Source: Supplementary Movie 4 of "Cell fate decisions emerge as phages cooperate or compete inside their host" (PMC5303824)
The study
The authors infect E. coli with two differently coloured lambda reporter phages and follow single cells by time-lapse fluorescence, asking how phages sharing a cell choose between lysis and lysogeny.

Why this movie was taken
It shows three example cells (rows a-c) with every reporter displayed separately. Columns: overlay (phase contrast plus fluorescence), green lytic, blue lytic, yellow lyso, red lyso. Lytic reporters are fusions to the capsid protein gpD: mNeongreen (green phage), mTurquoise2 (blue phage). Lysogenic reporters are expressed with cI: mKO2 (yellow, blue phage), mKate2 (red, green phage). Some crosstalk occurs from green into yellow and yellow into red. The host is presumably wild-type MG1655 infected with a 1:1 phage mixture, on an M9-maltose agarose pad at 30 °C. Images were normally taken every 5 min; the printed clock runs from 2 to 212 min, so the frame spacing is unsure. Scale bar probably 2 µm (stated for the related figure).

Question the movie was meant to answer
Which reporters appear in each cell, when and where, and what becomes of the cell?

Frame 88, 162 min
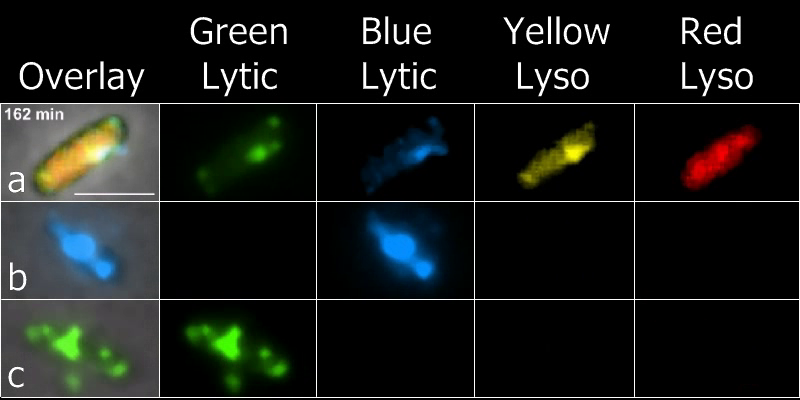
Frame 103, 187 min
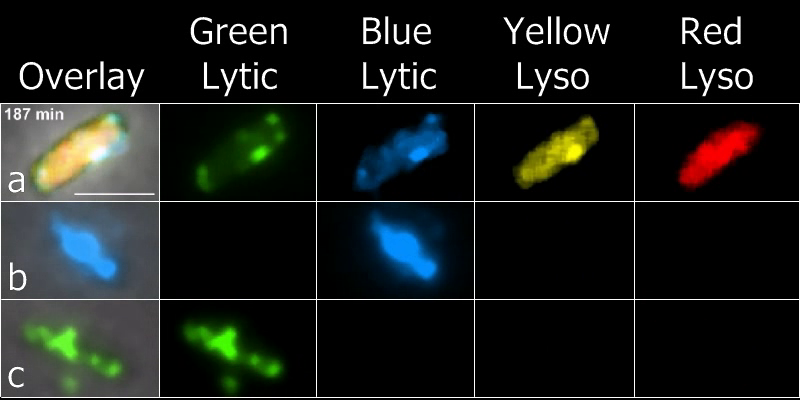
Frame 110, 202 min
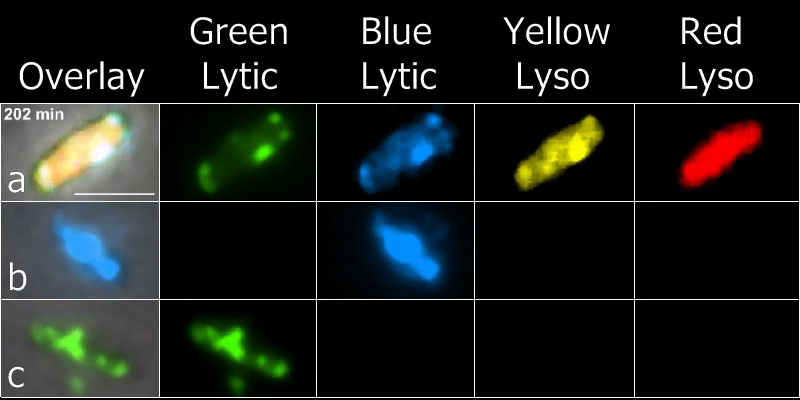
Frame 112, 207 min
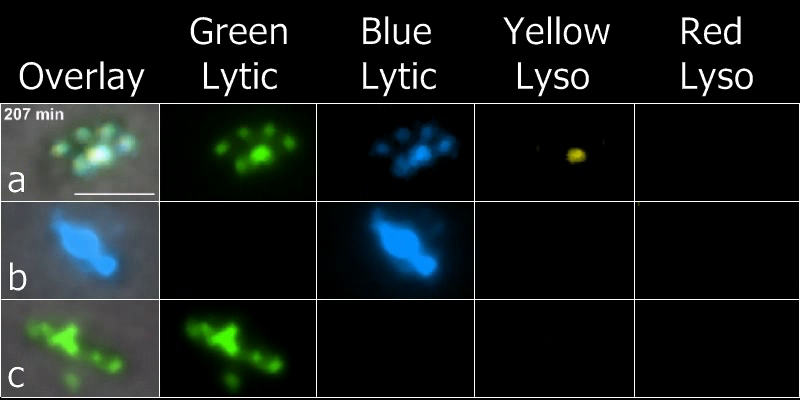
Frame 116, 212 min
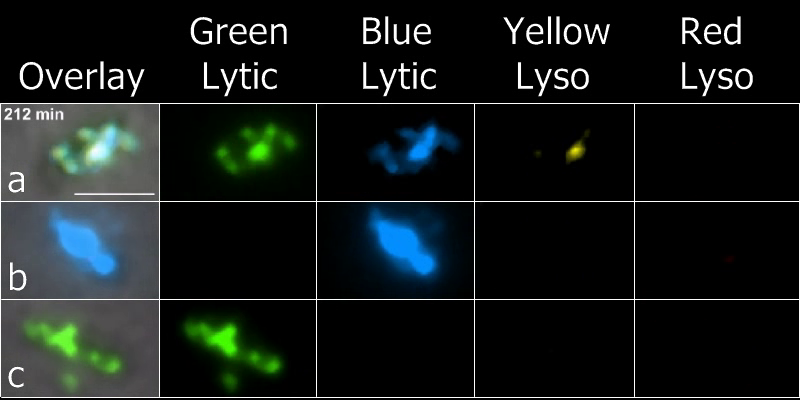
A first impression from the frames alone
GpD from two separately marked phages stays together when lysis scatters the assemblies. In cell a the two phages' gpD foci largely coincide before lysis. Between 202 and 207 min lysis breaks the pattern into about six foci, and each carries both gpD-mNeongreen and gpD-mTurquoise2. At 212 min one peripheral focus moves in both channels. Two independent sets of assemblies that merely lay near each other in the cell should partly separate when the cell bursts. Staying together suggests physical mixing: capsids built from a common diffusible gpD pool, capsids of both phages held on shared DNA or debris, or co-aggregated fusions. gpD is known to add to the outside of an expanding head, so mixed decoration is plausible. It would mean that phages keeping separate genomes still share coat protein. Bleed-through is unlikely, because cell c's brighter mNeongreen foci leave the mTurquoise2 panel dark.

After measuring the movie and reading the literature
Coat-protein clumps keep both phages' colours after lysis
When a bacterium infected by two differently coloured lambda phages bursts, its leftover coat-protein clumps still carry both colours; the source paper already explains this by shared coat protein and already counted two-coloured progeny phages.

First, what could not be tested: the movie cannot show what is inside a focus. A focus is about 0.3 um wide and the images are display-scaled, so one mixed head, many heads or aggregated protein look alike. No genotyping of packaged genomes or electron microscopy was found in the parts of the paper read.

Lambda heads are coated with the decoration protein gpD. Here two phages in one cell carry gpD in different colours. In cell a, lysis at 207 min removes the rod and leaves six green foci. All six carry blue signal at 207 and at 212 min. Five of six blue peaks are separately resolved at 207 min and six of six at 212 min, 2-5 px apart, roughly two to three times closer than rotated or mirrored patterns. With drift removed, the five linkable foci move together in both channels (r=0.79, p=0.008), but this rests on two images. Saturated green in cell c leaves blue at zero and the reverse holds in cell b, so bleed-through is unlikely.

Some numbers cut the other way. Before lysis only four of seven green peaks have a nearby blue peak, because blue is broad and clipped. After lysis about a quarter of green area falls below the blue threshold. Colour balance differs between foci and keeps drifting in Movie 1 ghosts, so ratios prove nothing about composition.

The pattern appears in four of four mixed-lytic cells found: cell a, Movie 2 cell c and two ghosts in Movie 1. The last three are overlays recognised by their cyan colour. Movies 3 and 5 offer no mixed lysis to test.

The cause is best taken from the source paper, which already reports it. The text says both reporters co-localise and that assembling phages use both gpD fusions. Figure 1a draws two-coloured progeny and Figure 1f shows cyan foci after lysis. In the review file the authors explain this very panel by random assembly from two gpD pools. Most tellingly, Figure 3h counts phage foci in cleared lysates of mixed infections: 24% two-coloured in rich and 10% in minimal medium. That is below the 40% predicted, which the authors read as competition between phages. Multiplying 40% by the 27% of dual-colour lytic cells that lyse mixed gives about 11%, so mixing within such cells could be nearly complete; this is my inference. A review lists capsids as goods shared in coinfection, and a later paper finds gpD diffuse before it forms foci.

What is left as new is a minor point: in single cells the overlap outlasts lysis, as the paper's own pictures show without saying so. Lysis is also a weak test, because the foci stay within the ghost.

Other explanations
(1) Single-colour heads tied together by DNA, membrane or debris: cannot be excluded inside the ghosts, but should give few two-colour foci in a chloroform-cleared lysate; about 7% as the main cause. (2) Co-aggregated gpD fusions not on heads: possible for the largest foci, since wild-type gpD is needed for stable capsids; also needs a shared pool; about 8%. (3) Bleed-through between the gpD channels: no sign in cells b and c, and authors found none. (4) Chance overlap: rejected by rotation, flip and other-cell nulls for the post-lysis frames. The first reader's argument that lysis should separate neighbours is weak: foci stay within a ghost about a cell long on the pad.

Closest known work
PMC5303824 (source, opened): same phages, same co-localisation, same explanation, plus two-colour progeny in lysates; what is left is only the frame-by-frame note that the overlap outlasts lysis in single cells. PMC7393140 (opened): single-colour gpD-mNeongreen first diffuse, later focal at phage DNA clusters; no two-colour gpD in passages read. PMC7232179 (opened): review naming capsids as shared intracellular public goods in coinfection. PMC3850075 (opened): mosaic lambda heads of wild-type and modified gpD, for display, not coinfection.

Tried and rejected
My first report said single-virion two-colour imaging was missing; wrong: the bulk lysate assay of Fig. 3h does nearly that. Bleed-through (the black floor limits sensitivity). Chance overlap. Saturation: five of six post-lysis green foci are unclipped. Colour ratios as a test of mixing: dropped, because Movie 1 ghost one slides from index 0.88-1.4 to 0.59-0.69 (frames 85 to 120) and ghost two from 3.2 and 2.6 to 1.1 and 1.0 (frames 120 to 150) after lysis or under changing display.

